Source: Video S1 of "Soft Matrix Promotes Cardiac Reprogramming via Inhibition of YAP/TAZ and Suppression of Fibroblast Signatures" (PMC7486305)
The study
The authors use viral vectors to make mouse fibroblasts express cardiac transcription factors, aiming to convert them directly into induced cardiomyocytes (iCMs), and test whether the stiffness of the culture surface affects this. Surfaces are Matrigel-coated plastic dishes or Matrigel-conjugated polyacrylamide hydrogels from 1 to 126 kPa.

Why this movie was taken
It accompanies the comparison of surfaces of different stiffness. Fibroblasts from αMHC-GFP transgenic mice were plated on an 8 kPa hydrogel, transduced the next day with retroviruses carrying GATA4, HAND2, MEF2C and TBX5 (GHMT), and cultured for 4 weeks. It is a single-panel greyscale transmitted-light view (it looks like phase contrast; the method is not stated in the text available). No fluorescence is shown, so the GFP reporter cannot be read here. There are 151 frames; no clock or scale bar is visible in the frames seen, and the frame interval is not given. No untransduced or stiffer-surface control is included.

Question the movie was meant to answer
What spontaneous activity, if any, do the cells show after 4 weeks on this surface, and where in the field?

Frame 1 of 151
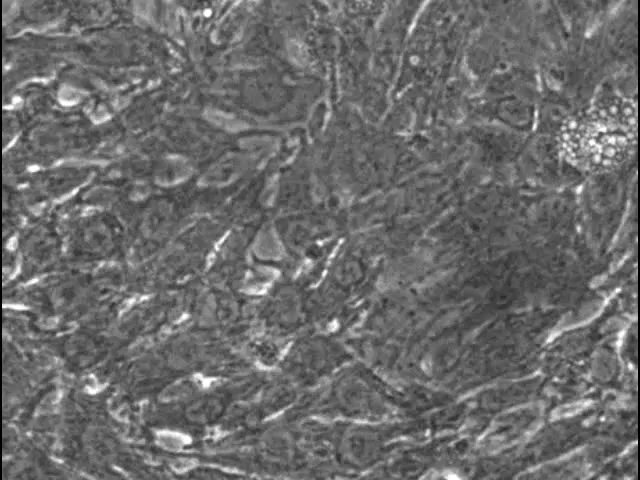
Fibroblasts forced to express GATA4, HAND2, MEF2C and TBX5 have had four weeks on a soft 8 kPa gel to swap their own gene programme for a cardiac one. In heart muscle, an action potential opens L-type calcium channels, the sarcoplasmic reticulum releases more calcium, and sarcomeres shorten until calcium is pumped back. A converted cell that fires on its own and has working sarcomeres should therefore twitch repeatedly and tug on its neighbours. The gel, close to the stiffness usually reported for heart muscle, can yield to that pull; stiffer surfaces resist it and, in other work, promote YAP/TAZ signalling and a fibroblast state.

The cells now form a crowded, probably overlapping sheet. Broad, flat cells with visible nuclei lie among spindle-shaped ones, many aligned in parallel, with bright edges where cells are thicker or bordered by gaps. One rounded cell is packed with refractile droplets, probably lipid, which suggests an adipocyte-like or stressed cell in a mixed population. No sarcomere striations can be resolved, and shape alone cannot separate iCMs from unconverted fibroblasts. A still frame also cannot show beating; the test is whether particular cells shorten and relax repeatedly, and whether neighbours move with them or are merely dragged.

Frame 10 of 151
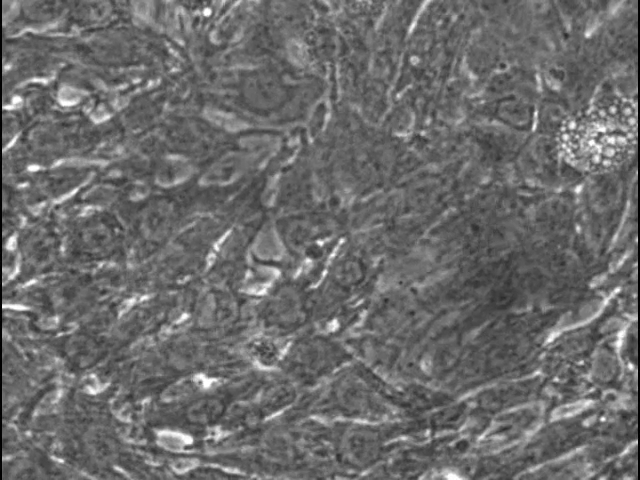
Several cells in the sheet are already beating. Partway through the interval, part of the flat sheet closest to the droplet-filled cell draws its two sides together and lets go again, all within about five frames. By the end, two more cells are shortening: a broad, flat cell off the tip of the wedge-shaped cell, whose two ends move toward a nucleus that stays at mid-length, and a flat cell beside the granule-rich cell, whose ends come about 6% closer. Ends moving inward from both sides are what sarcomeres pulling on adhesions at each end would produce; drift of the gel would carry both ends the same way.

The movements are only a pixel or two, so they are easy to miss. The granule-rich cell slides slightly toward its shortening neighbour, and is probably a passenger pulled through shared adhesions and the yielding gel. Other cells, including the large flat cell with a round nucleus on the far side of the wedge's tip, keep still, as unconverted fibroblasts under steady stress-fibre tension would. The active sites do not all shorten at once, which suggests separate pacemakers. One beat from each does not yet show a rhythm.

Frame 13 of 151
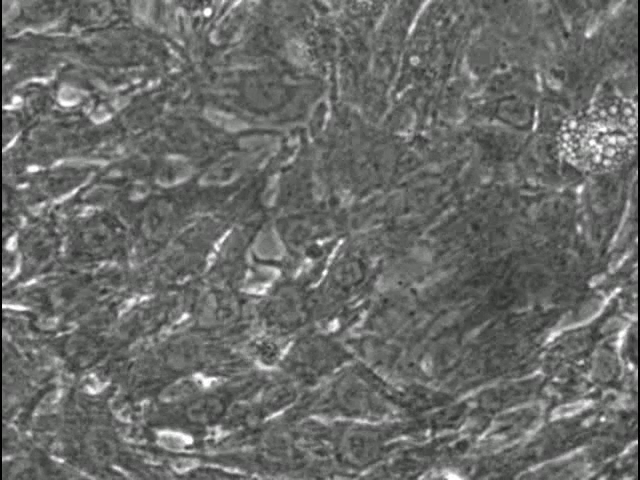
Two of the shortening cells relax, and a third contracts and begins to let go. The flat cell off the wedge's tip and the flat cell beside the granule-rich cell are back near their resting length within two or three frames. The flat sheet on the wedge side of the dark region between the wedge and the droplet-filled cell pulls inward at frame 11 and is slack again by frame 13. In heart muscle this fast release follows the pumping of calcium back into the sarcoplasmic reticulum; here it would be helped by recoil of the stretched gel and neighbours.

The granule-rich cell, which had been drawn toward its shortening neighbour, slides back as that neighbour relaxes. Its dark granules move together with its bright border, so this is a tug from outside; transport along microtubules would scatter granules one by one inside a stationary cell. At the end, the cell with an oval nucleus beside the droplet-filled cell starts to contract. Each of these cells pulls and releases on its own timing.

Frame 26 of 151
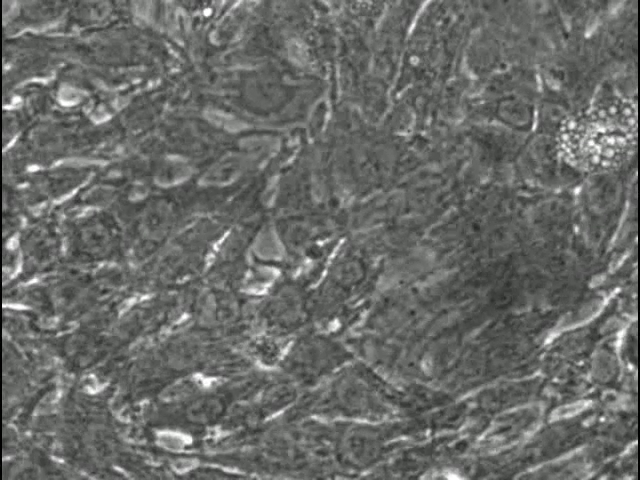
The beating continues, with different cells taking turns. The oval-nucleus cell beside the droplet-filled cell contracts at frames 14–15 and relaxes by 17. The droplet-filled cell is pulled toward it by about one and a half pixels and then springs back, so the droplet cell is cargo, dragged through adhesions or the gel. A round-nucleus cell on the other side of the wedge's spindle neighbour twitches at frames 16 and 26.

The flat cell beside the granule-rich cell gives a second beat at frames 21–22, and the granule-rich cell repeats its earlier slide and return. A repeat along the same line is what a beating neighbour predicts. At the end, the flat sheet between the wedge and the droplet-filled cell is contracting again, and the beaded border beneath the droplet-filled cell has been drawn almost two pixels toward it.

The flat cell off the wedge's tip stays at rest all this time. One cell resting while others beat argues for independent pacing, and against a focus change or movement of the whole gel.

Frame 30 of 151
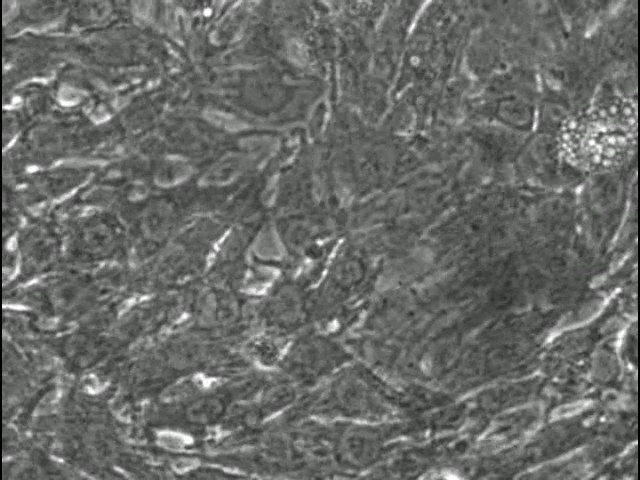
The contraction between the wedge and the droplet-filled cell passes along the flat sheet and then lets go. Its wedge side is already relaxing when the side nearest the droplet-filled cell shortens, peaking at frame 28, about three frames later. This could be one long cell contracting in sequence or two neighbours, with the second triggered through gap junctions or by stretch; the frames cannot separate these.

The beaded border reaches its furthest point, just over two pixels inward, at frame 27 and has nearly returned by frame 30, and the droplet-filled cell moves back with it. That full pull and recoil, in step with the shortening beside it, makes this a beat. The return is probably calcium reuptake in the contracting cell plus elastic recoil of the gel and the cells it had dragged.

The flat cell beside the granule-rich cell begins its third contraction at the end, and the granule-rich cell starts to slide toward it again. The wedge-shaped cell barely moves, so these pulls fade within a cell length or two.

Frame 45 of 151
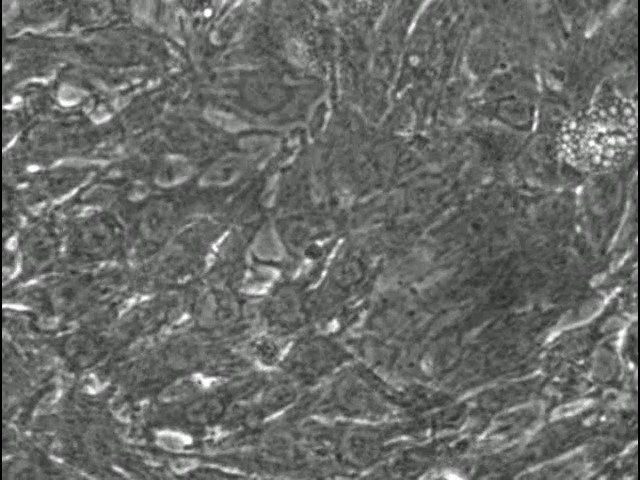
The flat cell off the wedge's tip gives its strongest beat so far. Its two ends come about 10% closer at frame 33 and are back by frame 36, with the nucleus staying near the middle. The wedge and the dark body beside the thin spindle cell are tugged toward it by less than a pixel and then return. This symmetrical shortening and quick recoil is what a cell with working sarcomeres and calcium cycling should do, and it makes this the clearest candidate iCM in the field.

The cell beside the granule-rich cell beats at frames 31 and 40, so its pauses of about 9–11 frames are now a rhythm. Each of its beats follows, by four to six frames, a contraction in the outer neighbours of the round-nucleus cell, which suggests that these two distant sites are linked. Between the wedge and the droplet-filled cell, the wedge side shortens at frames 31 and 41, and the far side again follows, at frame 44, while the beaded border is pulled in a second time.

Fine texture sharpens abruptly at fixed intervals, as video coding would cause, but the beats do not keep to that schedule.

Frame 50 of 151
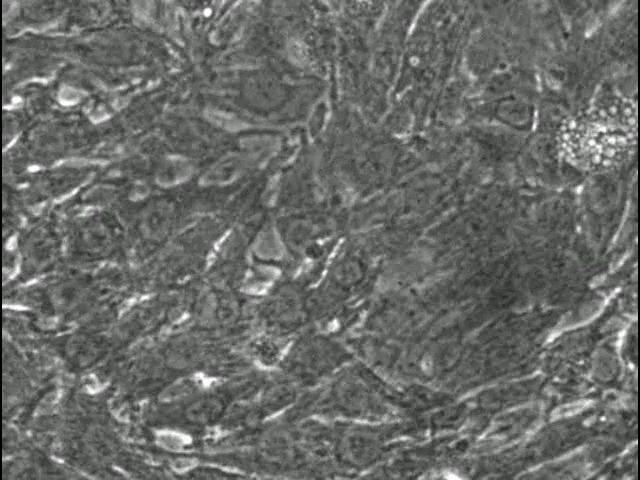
The flat cell off the wedge's tip is contracting again. It lies at full length until about frame 47, then its ends draw together to about 10% shorter at frame 50, matching the depth of its last beat. Reaching a similar depth after a pause of about 17 frames suggests that it reloads its calcium store fully between beats.

Other cells beat in the gaps. The oval-nucleus cell beside the droplet-filled cell and the far side of the neighbouring flat sheet are relaxing as the interval opens, the outer neighbours of the round-nucleus cell contract at about frames 45–46, and a cell near the long, bright spindle beneath the droplet-filled cell twitches at frame 48. The flat cell beside the granule-rich cell starts to shorten at frame 50, again a few frames after those outer neighbours.

The thin spindle cell on the other side of the wedge is swung back after a two-pixel displacement. It moves without visibly changing length, so it is probably a fibroblast carried by beating neighbours.

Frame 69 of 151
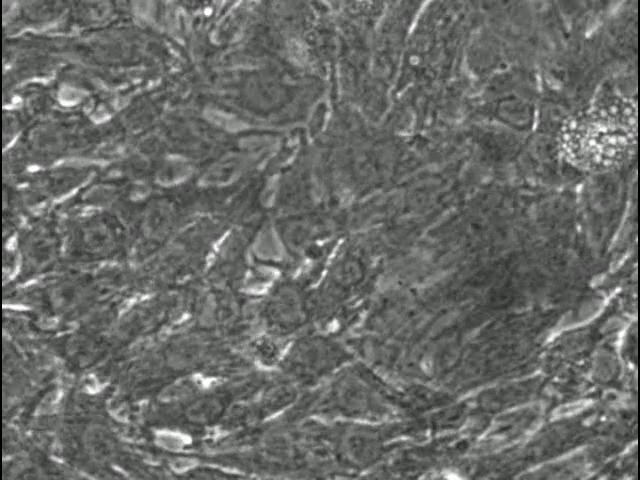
The cells keep beating at their own rates through this longer stretch. The flat cell off the wedge's tip relaxes by about frame 54, rests, and shortens again by about 8% at frames 65–66. The cell beside the granule-rich cell beats at 51 and 64, and the flat sheet between the wedge and the droplet-filled cell at 53 and 65 on its wedge side and at 58 on its far side. A small flat cell between the round-nucleus cell and the spindle is fastest, beating about every seven frames.

These different intervals mean that no single pacemaker drives the field. Unconverted fibroblasts between the beating cells may slow or block current: in culture, fibroblasts can join cardiomyocytes electrically but slow the signal and do little to stabilise the rhythm [PMC3123623]. Incomplete conversion, with few gap junctions, would have the same effect.

The droplet-filled cell is tugged at frames 61–64 as the oval-nucleus cell beside it contracts. The dark body by the wedge shifts with the beat of the wedge-tip cell at 65–66 and moves back, so it is a passive marker of that cell's pull.

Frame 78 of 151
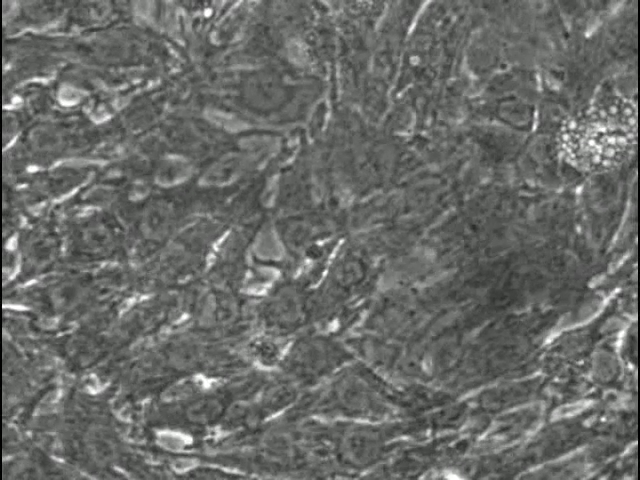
The flat cell off the wedge's tip is in its pause between beats, and the dark body and wedge beside it return close to their resting places. With that cell slack, nothing pulls on them, so the clearer look of the dark body is the resting state after the last tug, helped by refreshed image texture.

Elsewhere the beating goes on. A cell near the bright spindle beneath the droplet-filled cell contracts at frame 71 and relaxes by about 74. The outer neighbours of the round-nucleus cell shorten at frame 74, and four or five frames later, at the end of the interval, the cell beside the granule-rich cell is shortening too. That delay has held for almost every beat so far, so a link between the two sites is likely. Slow conduction through poorly coupled cells would fit, as would a cell firing when its neighbours stretch it.

The wedge side of the flat sheet toward the droplet-filled cell is at the peak of a contraction at frames 77–78.

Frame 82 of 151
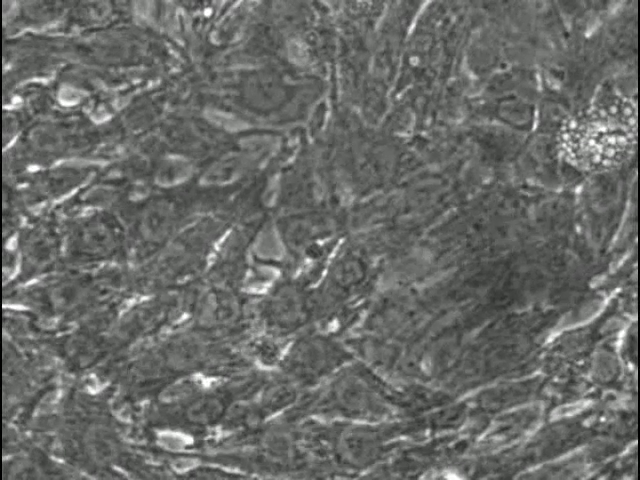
Within five frames, several cells pass through different phases of a beat. The wedge side of the flat sheet toward the droplet-filled cell relaxes by frame 80, and its far side contracts just afterward, peaking at frame 81. This near-to-far order, about three frames apart, has now appeared several times and suggests local coupling, or a contraction travelling along one long cell.

The flat cell beside the granule-rich cell peaks at frame 79 and is slack by 80. The granule-rich cell is drawn toward it and slides back, which explains why its granules look compact and then looser: they are carried and released by the neighbour's pull. The round-nucleus cell beyond the spindle contracts at frame 80.

The flat cell off the wedge's tip is still near full length. Two strong contractions close by have not triggered it, so it is either refractory or, after a pause this long, more probably driven by its own pacemaker and weakly coupled to them.

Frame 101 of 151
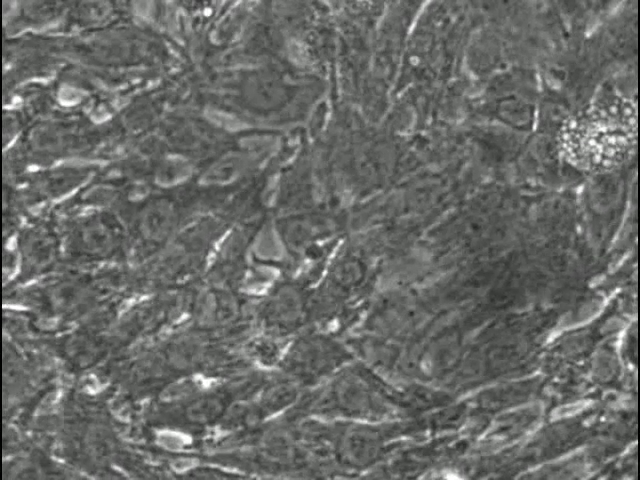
The flat cell off the wedge's tip beats twice in this stretch, shortening by about 9% at frame 84 and about 6% at frame 98. The second beat comes after a shorter pause and is shallower. In heart muscle, a beat that comes early finds the calcium store only partly refilled and the release channels not fully recovered; that could explain the weaker pull, though one example cannot show it. The dark body and the wedge are tugged toward this cell at both beats and released.

The cell beside the granule-rich cell beats at frames 90 and 101, each time four or five frames after the outer neighbours of the round-nucleus cell. At the end it is still shortened, so its granule-rich neighbour is being pulled. The flat sheet toward the droplet-filled cell beats at 88 and 96 on the wedge side, but the far side answers only the first. If these are two coupled cells, that is a dropped beat.

The round-nucleus cell contracts strongly at frame 96 and the oval-nucleus cell at 94. The sites clearly run at different rates, with no contraction crossing the whole sheet.

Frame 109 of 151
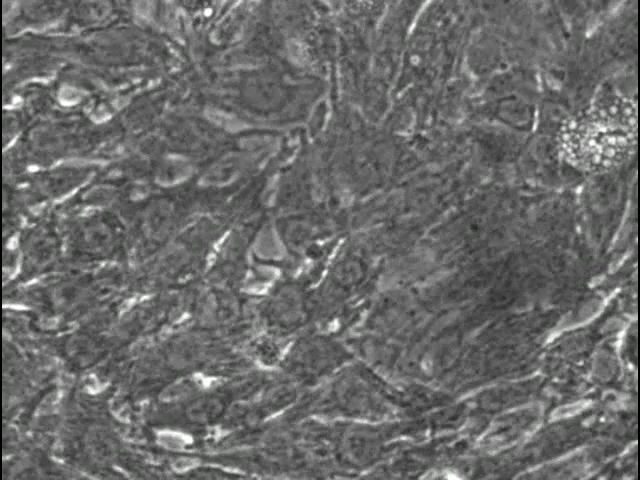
The flat cell off the wedge's tip rests between beats, but the sheet is not quiet. The cell beside the granule-rich cell relaxes within two frames at the start. The wedge side of the flat sheet toward the droplet-filled cell contracts at frame 108 and is still shortened at 109. The outer neighbours of the round-nucleus cell are beginning to shorten at the end, and the spindle-rich cells beyond the dark region are pulled about three pixels out of place at frame 109, one of the larger displacements in that area.

A one-frame disturbance at about frame 105 shifts texture in many separate cells at once, and fine texture sharpens everywhere at 109. Neither should be read as contraction. The beats differ from these: each takes two or three frames to build and release, stays within a cell or two, and moves borders as well as texture. A cell that is silent now, after several measured beats, is pausing and has not lost its contractile machinery.

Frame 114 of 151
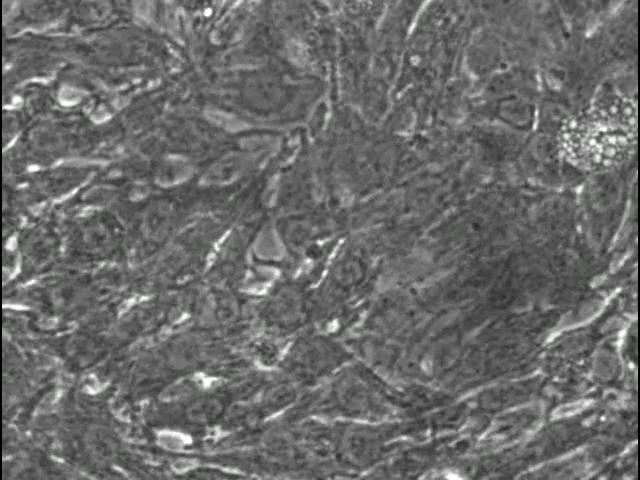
The flat sheet toward the droplet-filled cell completes another ordered beat. Its wedge side relaxes by frame 110, and its far side contracts at 111–112 and is slack by 114. The delay of about four frames resembles the earlier ones, which supports local coupling or a contraction spreading along one cell.

The outer neighbours of the round-nucleus cell peak at frame 110 and relax, and by frame 114 the cell beside the granule-rich cell is again starting to shorten. The granule-rich cell first sits almost a pixel away from that neighbour, while the cells between it and the wedge tighten, and then begins to move back toward it. Its position therefore shows the balance of pulls from both sides.

The flat cell off the wedge's tip stays at full length for the whole interval. Its pauses have been about 13–22 frames, so a silent stretch of this length is expected.

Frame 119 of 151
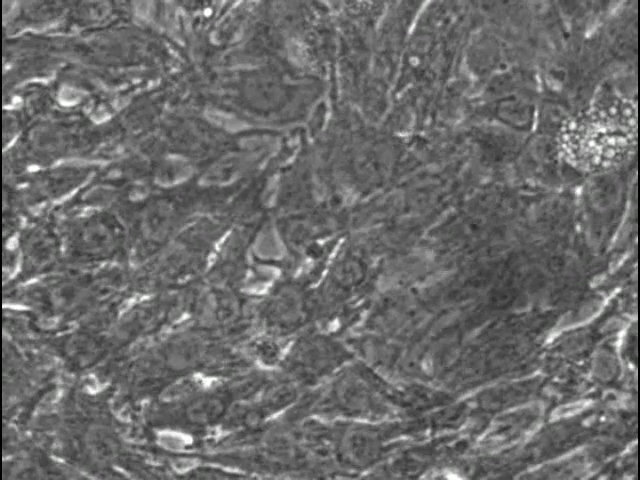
Several cells contract almost together, probably by coincidence of their separate rhythms. The cell beside the granule-rich cell beats first, at frame 115, five frames after its distant partner. The flat cell off the wedge's tip shortens by about 9% at frames 117–118 and is releasing by 119. The oval-nucleus cell beside the droplet-filled cell contracts at 116–118, and the wedge side of the flat sheet between wedge and droplet-filled cell reaches its peak at 119.

The droplet-filled cell is drawn almost a pixel toward the oval-nucleus cell and has started back by the end, confirming that it is a passenger. The wedge and its dark body are tugged toward the wedge-tip cell at the same time.

Each of these sites has beaten at other times without the others, so their closeness here does not show that one action potential spread through the sheet. Independent oscillators with different periods will sometimes line up.

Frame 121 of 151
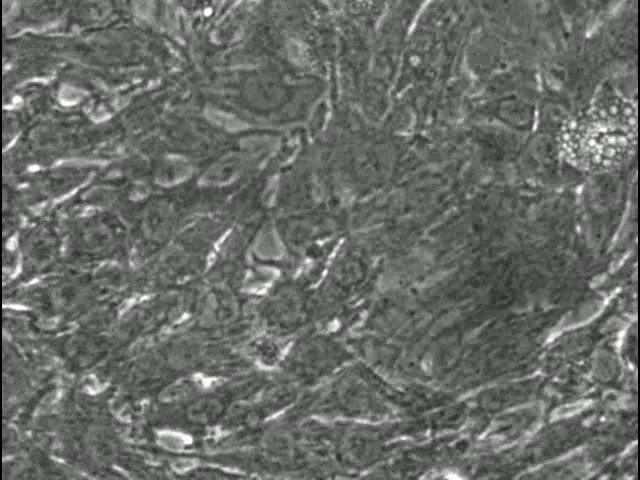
The cells that had just contracted now relax. The wedge side of the flat sheet toward the droplet-filled cell goes from fully shortened at frame 119 to slack at 121, and the flat cell off the wedge's tip regains almost its full length. The droplet-filled cell moves back to its resting place, which gives the recoil that the last interval lacked.

Relaxation within two frames is about as fast as the contraction was. In heart muscle it depends on calcium leaving the myofilaments as the sarcoplasmic reticulum takes it up; the stretched gel and neighbours probably help pull the cell back out. Stress-fibre contraction in a fibroblast is usually much slower and sustained, so these quick cycles fit muscle-type contraction better.

Granules and fine streaks lose definition before the image texture is refreshed at frame 121. That change is separate from the beat, which shows in the borders' positions.

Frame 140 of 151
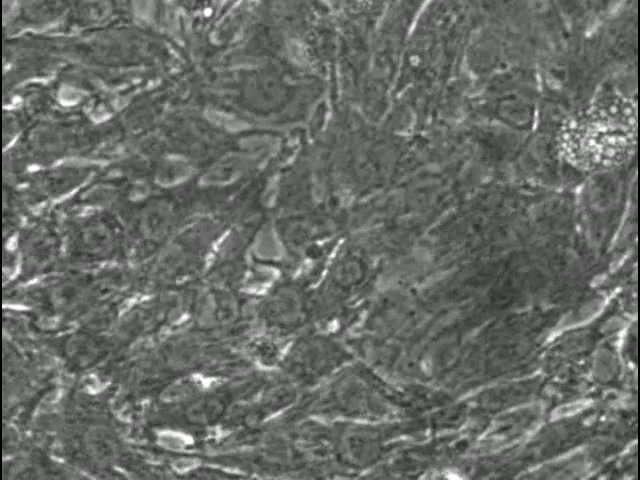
The cell beside the granule-rich cell beats at frames 125 and 137. Both beats follow contractions of its distant partners at 119 and 131 by six frames, so the pairing has held throughout. The granules shift toward this cell and return each time. Their apparent loosening and tightening is therefore real motion, but it is imposed by the neighbour, and fine-texture refresh adds to the look of it.

The flat cell off the wedge's tip shortens by about 8% at frame 131 and relaxes within three or four frames. The flat sheet toward the droplet-filled cell gives a small beat on its wedge side at 127, then one of its strongest at 136, with the far side contracting about two frames later. The beaded border is drawn nearly two pixels inward at 137 and recoils, and the droplet-filled cell moves with it. The round-nucleus cell beats at 127 and 135.

The beats keep recurring in the same cells and along the same lines, as spontaneously active iCMs would. Their uneven size and spacing suggest immature or unstable pacemaking.

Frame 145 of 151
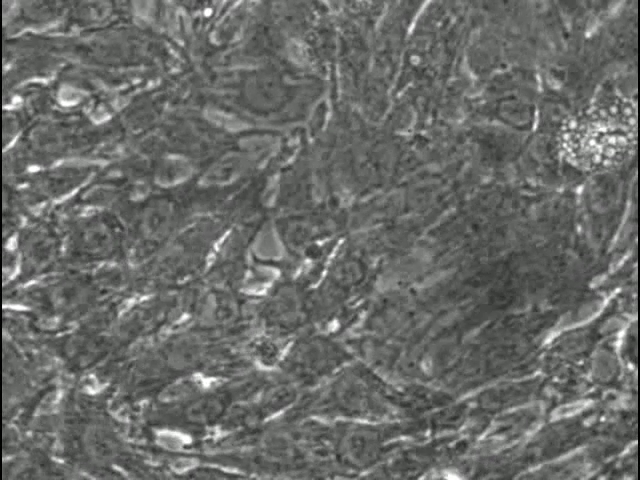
The strongest beaters are resting, while others take a turn. The flat cell off the wedge's tip stays at full length, and the cell beside the granule-rich cell is slack, so the granules stay in place. That stillness is part of the rhythm: both cells have paused for at least this long before.

The wedge side of the flat sheet toward the droplet-filled cell contracts at frame 142 and relaxes by the end. The round-nucleus cell gives a weaker twitch at 144, and its outer neighbours contract at 142. Given the steady delay seen so far, the cell beside the granule-rich cell should fire within a few frames.

Nuclei in the flat cells lose definition before the image texture is refreshed at frame 145, without any movement of their borders; that is not contraction. Comparing the two kinds of change shows why position is the safer sign of beating here.

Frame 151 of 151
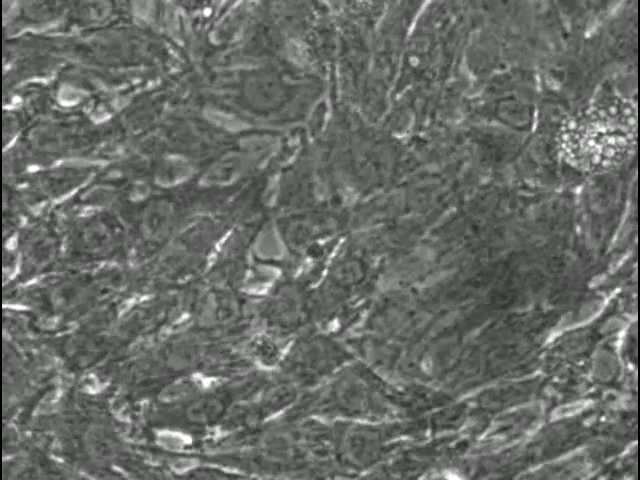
The cell beside the granule-rich cell beats at frames 146–147, five frames after its distant partners, and is slack by 148; the granule-rich cell is pulled toward it and slides back. The flat cell off the wedge's tip then begins its next contraction at 149 and is still shortening when the movie ends, already about 11% shorter. The wedge and the dark body beside it have been tugged about a pixel toward it.

Over the whole movie the sheet shows spontaneous, repeated contraction at many sites. The clearest are the wedge-tip cell, the flat sheet between the wedge and the droplet-filled cell, the cell beside the granule-rich cell, and the cells around the round and oval nuclei. Their intervals differ, typically from about 7 to 19 frames, and no wave crosses the field. Local links do appear, in the steady delay between two distant sites and in the near-to-far order of the flat sheet.

A mosaic of beating iCMs, weakly coupled within a largely passive fibroblast sheet, would explain this. Without GFP, an untransduced culture or a stiffer gel, the movie cannot prove the cells' origin or tie their beating to stiffness.

